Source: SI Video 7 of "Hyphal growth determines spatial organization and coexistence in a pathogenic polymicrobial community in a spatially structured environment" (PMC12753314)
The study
The authors grow mixtures of the lung pathogens Pseudomonas aeruginosa, Staphylococcus aureus and Candida albicans on agarose surfaces and in small microfluidic boxes sized like lung alveoli, and ask how confinement affects where each species grows and whether they coexist.

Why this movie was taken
It belongs to the experiments that grow species in pairs. Here a P. aeruginosa PA01 strain with a frameshift mutation in mexT (blue, eCFP) is grown with C. albicans CAF2.1 (red, dTomato), a fungus that can grow as yeast or as hyphae; S. aureus is not included. Inactivating mexT mutations are common in clinical isolates. Fluorescence is overlaid on brightfield (grey). A single view shows one square box, side 150 µm and 8 µm thick, with one closed end and one side open to a main channel perfused with artificial sputum medium at 37 °C. The closed end appears to be at the top, judging from the visible walls. One frame per hour; printed clock 00:00 to 23:00 hours.

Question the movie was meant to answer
How do the mexT mutant and C. albicans each grow and distribute themselves in the box over time when no third species is present?

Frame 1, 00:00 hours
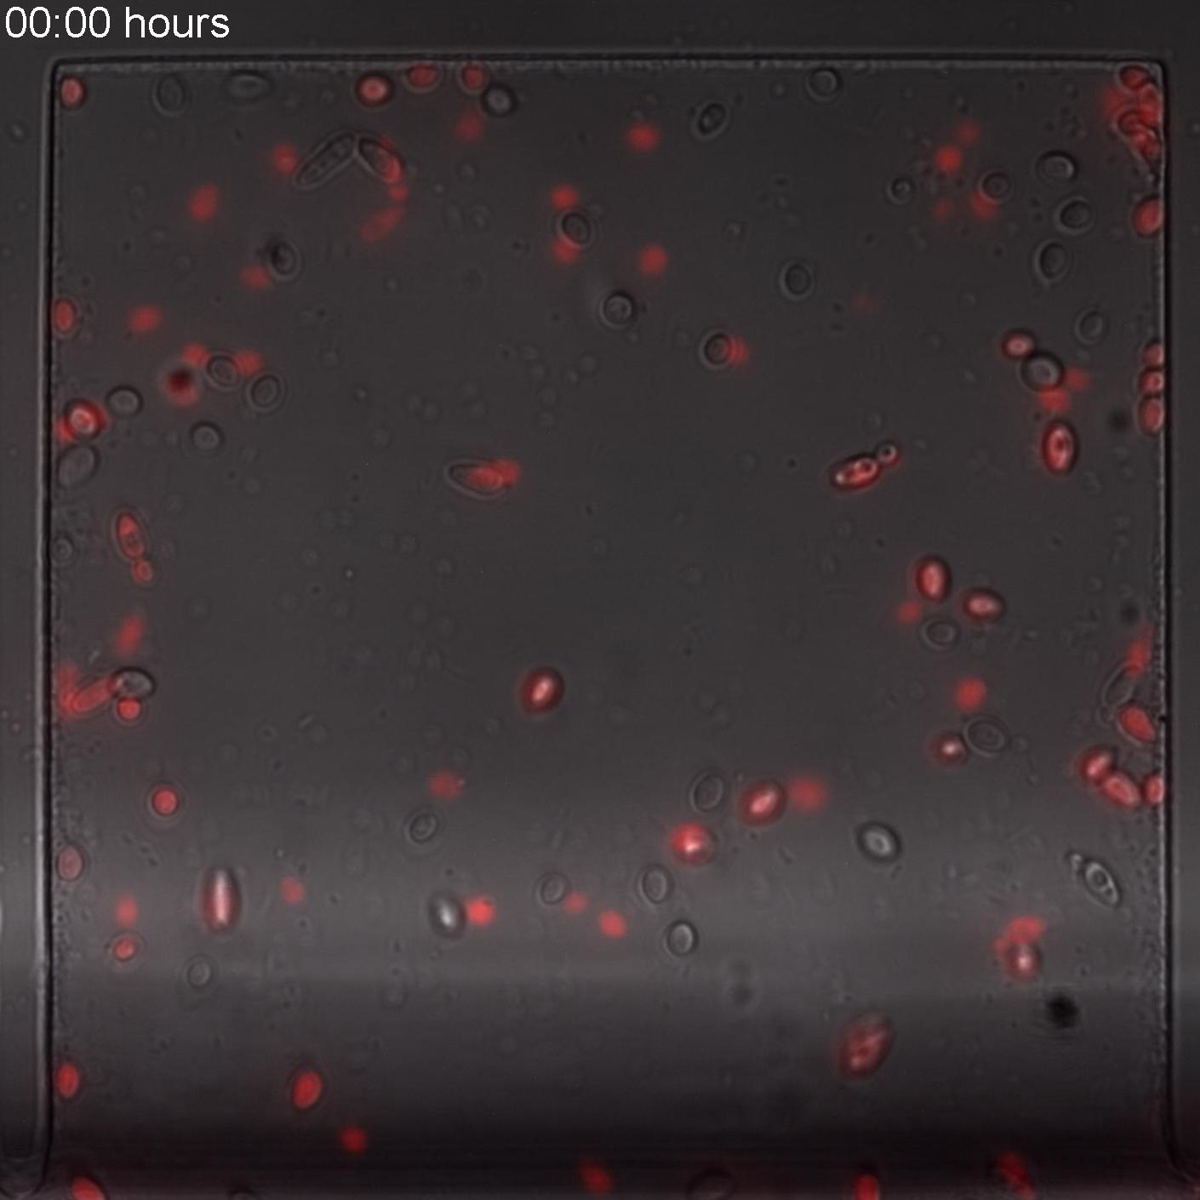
Two organisms with different ways of filling space share a dead-end chamber. C. albicans buds as yeast or, at 37 °C with suitable cues, extends hyphae; P. aeruginosa divides as small motile rods that can pack into gaps. Medium flows past the open side, so nutrients and oxygen should reach the closed end mainly by diffusion, while growth pushes surplus cells out into the flow. At 8 µm deep, the box holds little more than one layer of yeast. MexT normally activates the MexEF-OprN efflux pump; in other work, losing it alters quorum sensing and the secretion of virulence factors. The experiment asks how this mutant and the fungus share the space without S. aureus.

At the start, C. albicans is sparse and almost entirely yeast: dTomato-positive ovals are scattered from closed end to opening, a few carry buds, and none has a clear long hypha. Many yeast are probably still loose, because their dTomato signal sits beside an unlabelled outline, as if they drifted between exposures; those at the side walls and in one closed corner align better and seem held. No eCFP signal stands out, so P. aeruginosa is too sparse or dim to identify, although some faint specks could be bacteria.

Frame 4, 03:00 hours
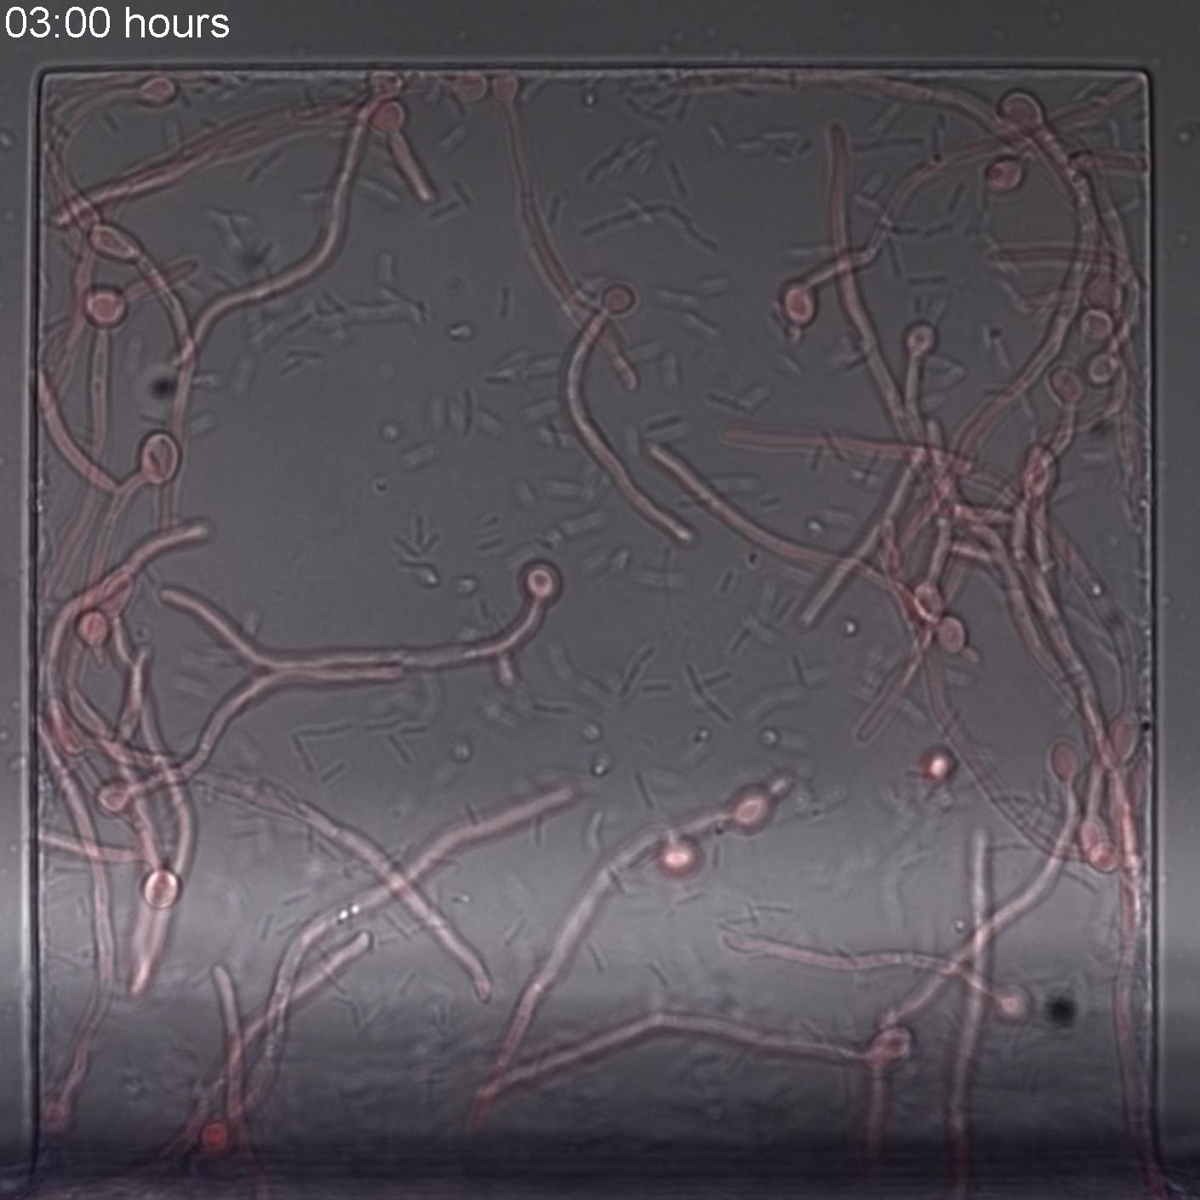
C. albicans has switched from yeast to invasive-style growth. Most retained yeast put out germ tubes within the first hour, and by three hours their hyphae span much of the box, many bending along walls or crossing neighbours. One central hypha has lengthened from roughly 10 µm to over 50 µm, about 20 µm per hour. In other work, polarized secretion at the tip drives such extension; warmth and medium cues probably triggered it here. The many loose yeast vanished by the first hour, probably washed out, leaving the side-wall cells to found the densest networks. Two bright yeast remain round, perhaps dormant or damaged.

P. aeruginosa is now clear in brightfield: rods multiply from sparse to numerous across the open spaces, many in pairs or small groups, consistent with division, though arrivals from the channel could contribute. Their eCFP remains barely detectable. The bacteria neither coat the hyphae nor visibly stop them, so space is still shared.

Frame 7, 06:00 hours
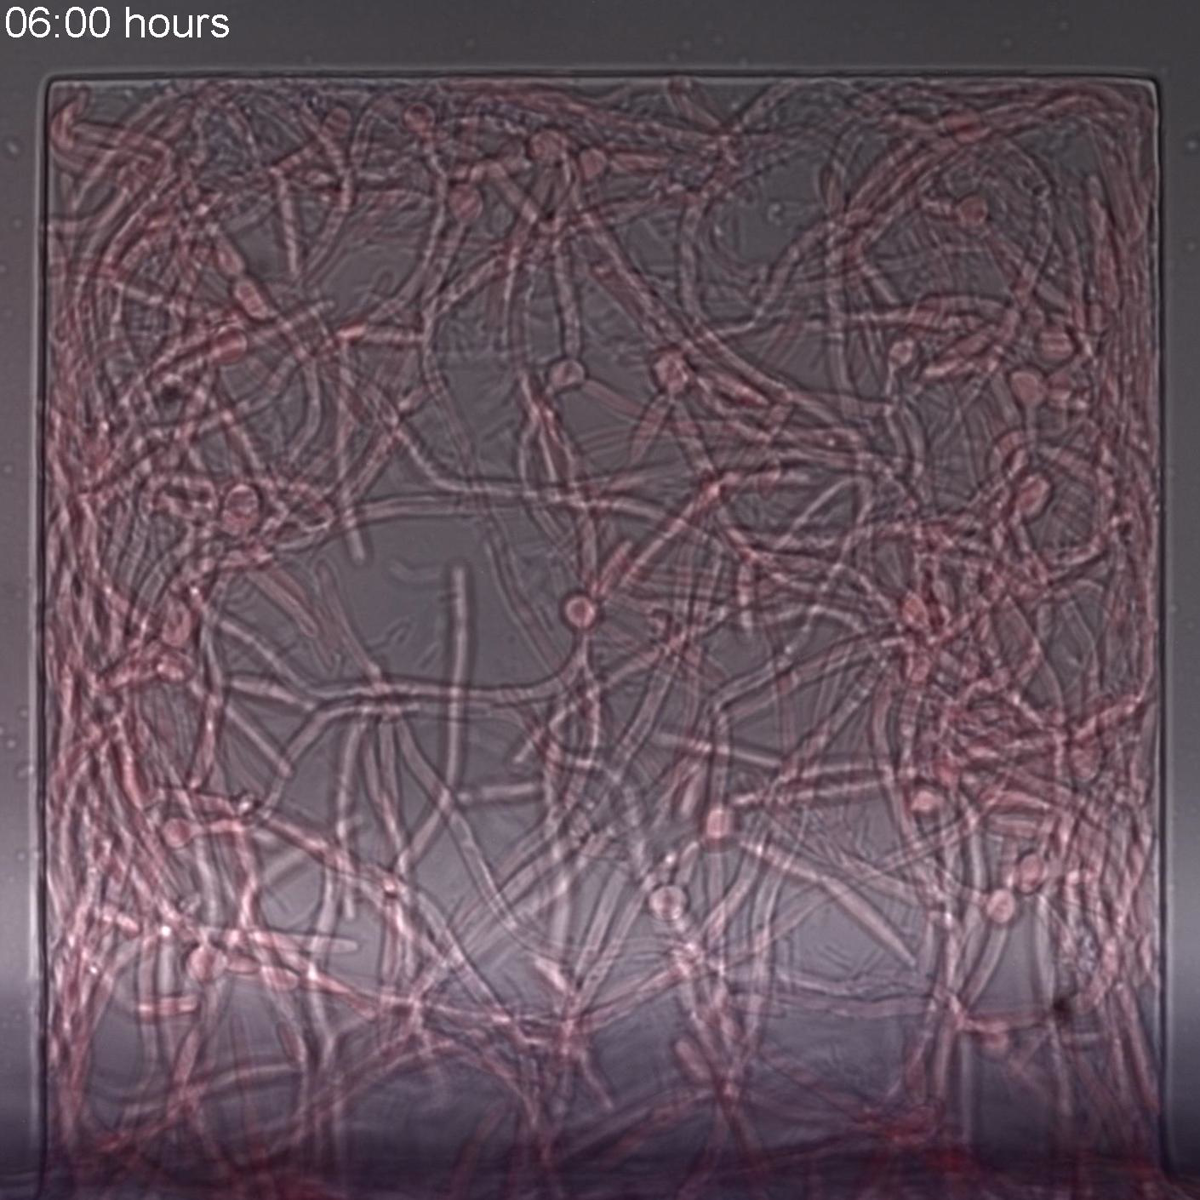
C. albicans has moved from colonizing the box to crowding it, now multiplying its growing tips by branching as well as extending them. Along one hyphal pair near a side wall, short lateral branches of about 10 µm at five hours exceed 30 µm by six, roughly matching the earlier tip speed. Hyphae following the side walls pile into thick bundles and push on their neighbours: one mother yeast moves about 10 µm inward. The two bright round yeast have dimmed, and one seems to have an outgrowth, so delayed germination now looks likelier than damage for at least that cell.

P. aeruginosa is being confined to the mesh. Rods thin out in the remaining central gap, while fine rod-like texture with faint eCFP appears among hyphae at the closed end. Growth in sheltered pockets, swimming or displacement by hyphae could explain this; overlying hyphae also hide rods. Fungal extension shows no obvious inhibition yet.

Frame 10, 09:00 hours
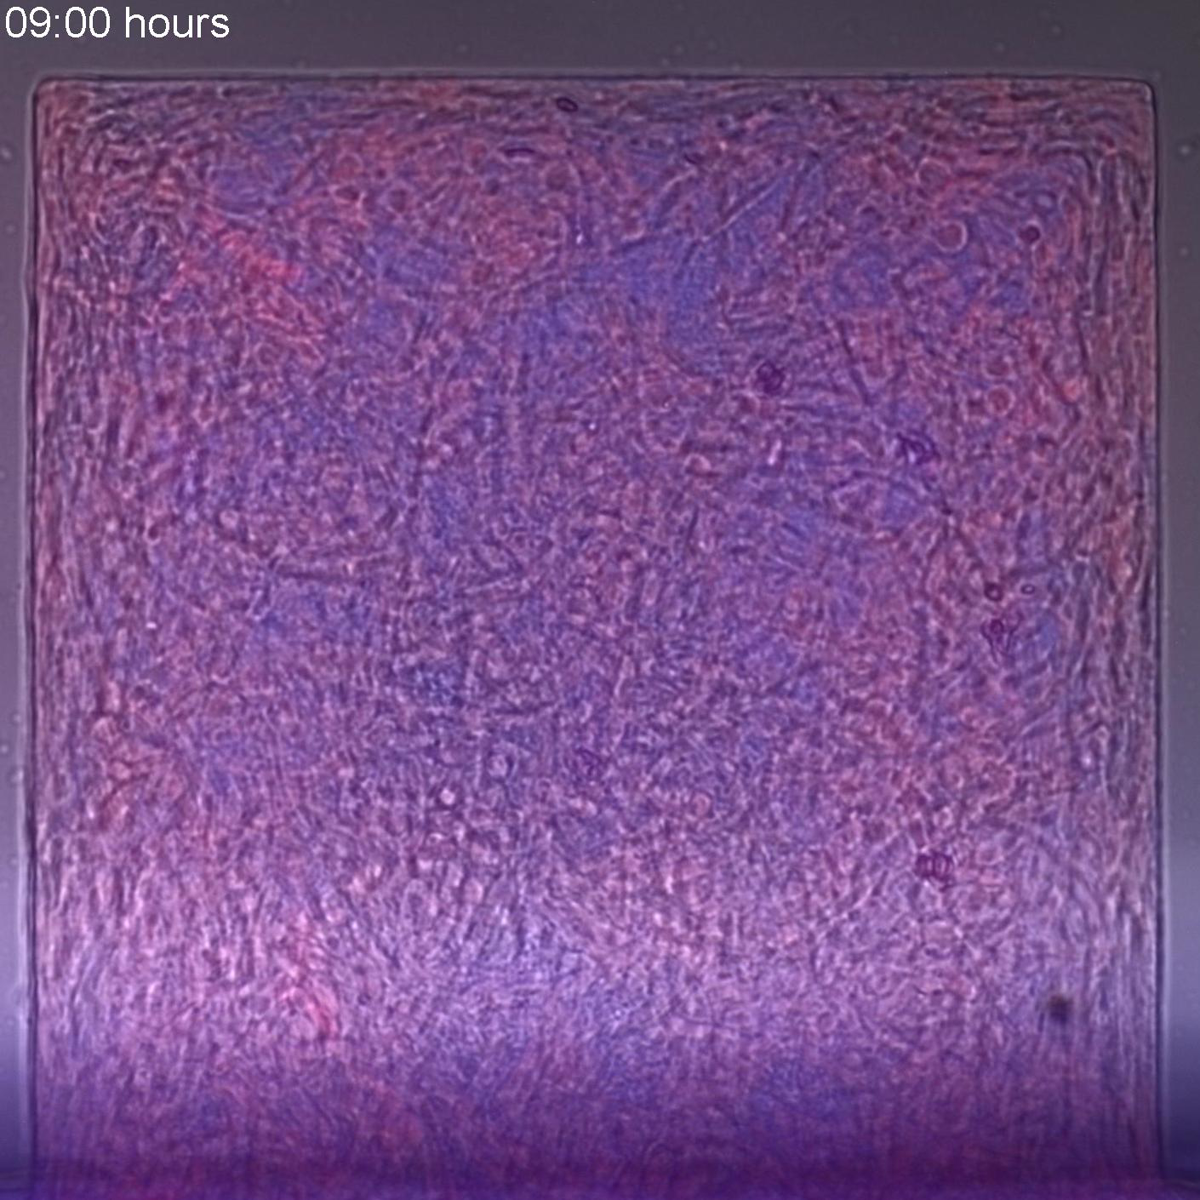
The two species have filled the box, and the contest shifts from colonizing open space to dividing up a packed one. C. albicans closes the central gap between seven and nine hours by adding and extending hyphae. Those near the opening lie mostly toward the channel by eight hours, as expected if crowded growth pushes outward.

P. aeruginosa gains most deep inside: eCFP rises first among hyphae at the closed end, forms finely granular patches of packed rods by eight hours, then spreads through the centre. This favours growth in sheltered pockets, where washout is weakest; a 30–40 minute doubling time would give roughly 20–60-fold growth in three hours. Oxygen probably still reached these cells, since eCFP needs it to mature. Some of the late, box-wide rise is haze, as background outside the walls also brightens.

Hyphae still run between the eCFP patches, so neither species has excluded the other. Two clusters of unusually bright dTomato could reflect stacked or stressed hyphae.

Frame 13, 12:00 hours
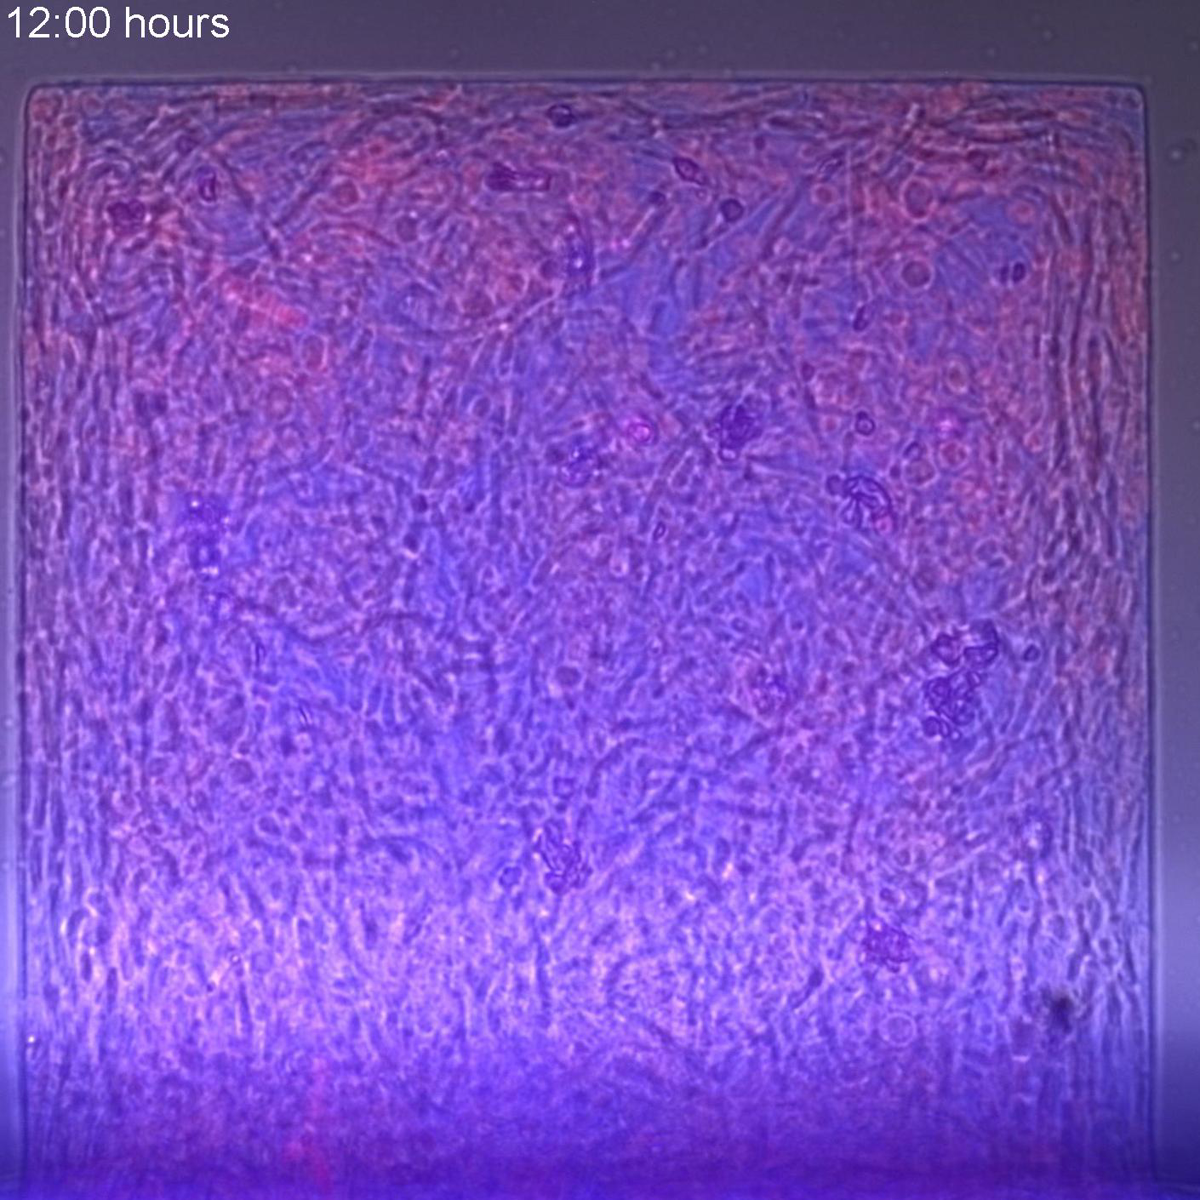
The packed community now grows mainly by pushing itself toward the channel. Hyphal structures near the opening move about 15 µm outward in three hours, mid-box structures about 8 µm, and those at the middle of the closed end hardly at all, as expected if expansion throughout the box adds up toward the only exit. Central stretching implies a bulk doubling of about 17 hours at 10–11 hours and 13 hours at 11–12, far slower than either species' early spread, so crowding or limited nutrients probably restrain net growth, although rods could also slip out through the mesh. Bundles along the side walls already slide almost as units, at about 3–5 µm per hour.

P. aeruginosa's eCFP keeps rising inside the mat. The sharp jump toward the opening between 11 and 12 hours comes mostly with a matching glow beyond the walls, so it probably reports bacteria in or near the channel; allowing for it, the signal is strongest mid-box. C. albicans persists throughout, with dTomato clearest at the closed end and side walls.

Dark-rimmed clusters multiply and enlarge, mostly by ten hours. Similar bodies form with this mutant and S. aureus in a companion box without fungus, so dying fungal cells are not needed to explain them; precipitates are likelier.

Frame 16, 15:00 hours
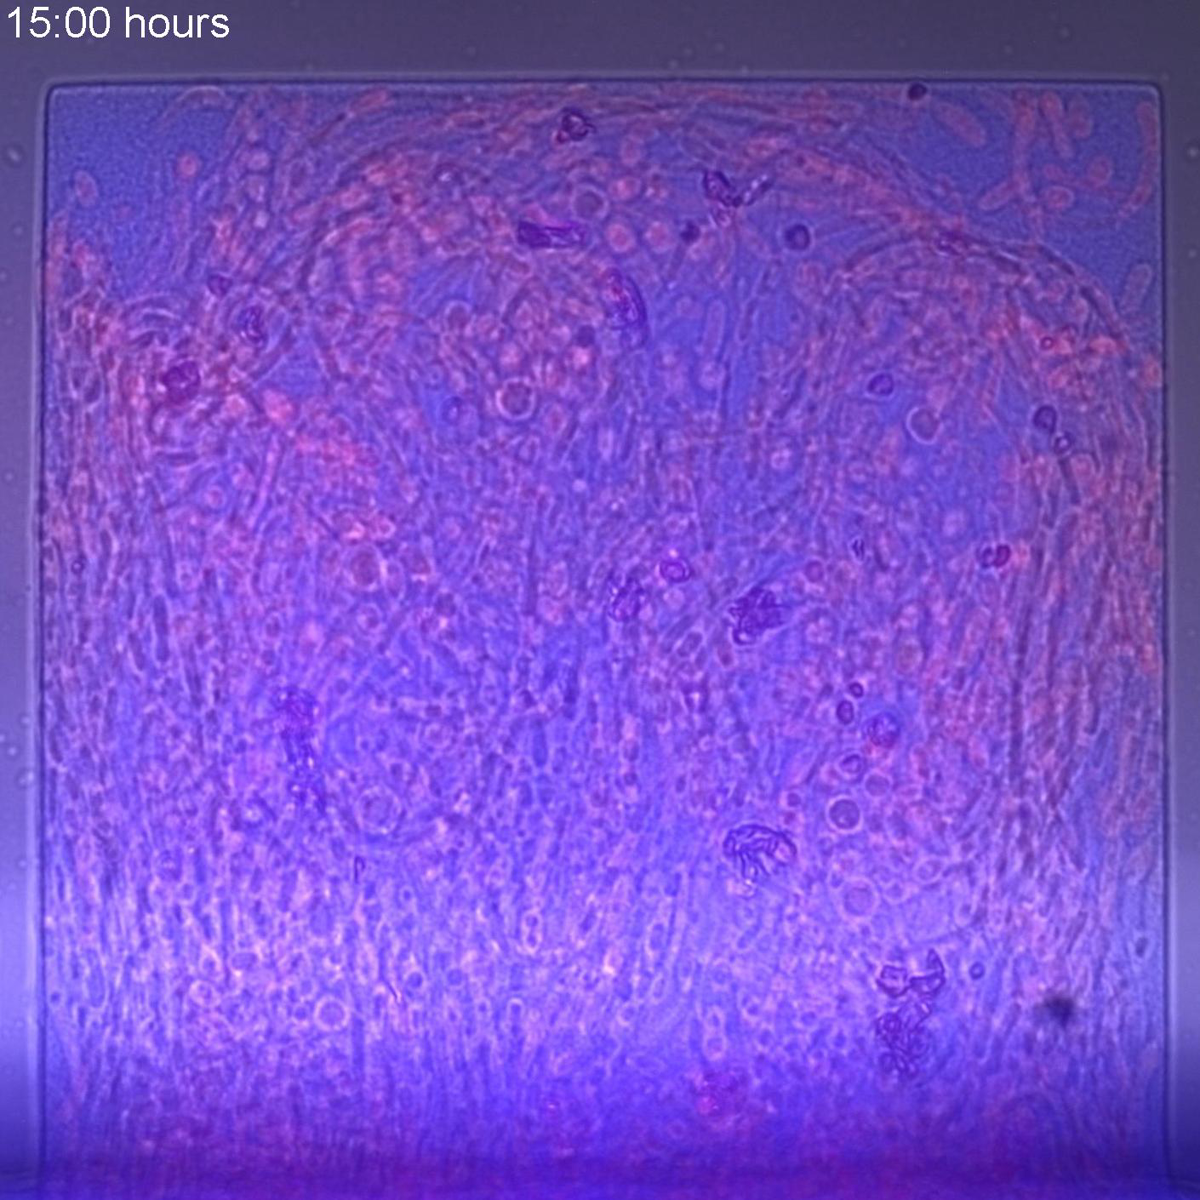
P. aeruginosa opens space behind the fungus as the whole mat starts to slide outward. Finely granular, eCFP-positive packed rods fill one closed corner by 13 hours and both by 14; by 15 hours one pocket is about 18 µm deep along the side wall and the other about 35 µm. Between 13 and 14 hours the hyphae along each side wall break into motion as a block, at about 11 µm per hour on one side and 20 on the other, with nearly the same speed from corner to mouth. By 14–15 hours they slow to about 9 and 18. Dark-rimmed clusters in the outer half jump from about 5 to 18–24 µm per hour, while the middle of the mat stays close to the end wall.

Such uniform sliding means the side bundles themselves barely expand: they are either pushed from the corners or pulled from the mouth by flow. The shallower pocket deepens roughly sixfold in one hour, faster than division inside it alone should manage, so rods probably also enter from the neighbouring mesh.

C. albicans persists: dTomato-positive ovals and short filaments stay behind in the pockets, and dense bundles still line the side walls. Rounded or swollen fungal cells, already present by 12 hours, are easier to see, perhaps budding yeast or stressed hyphae.

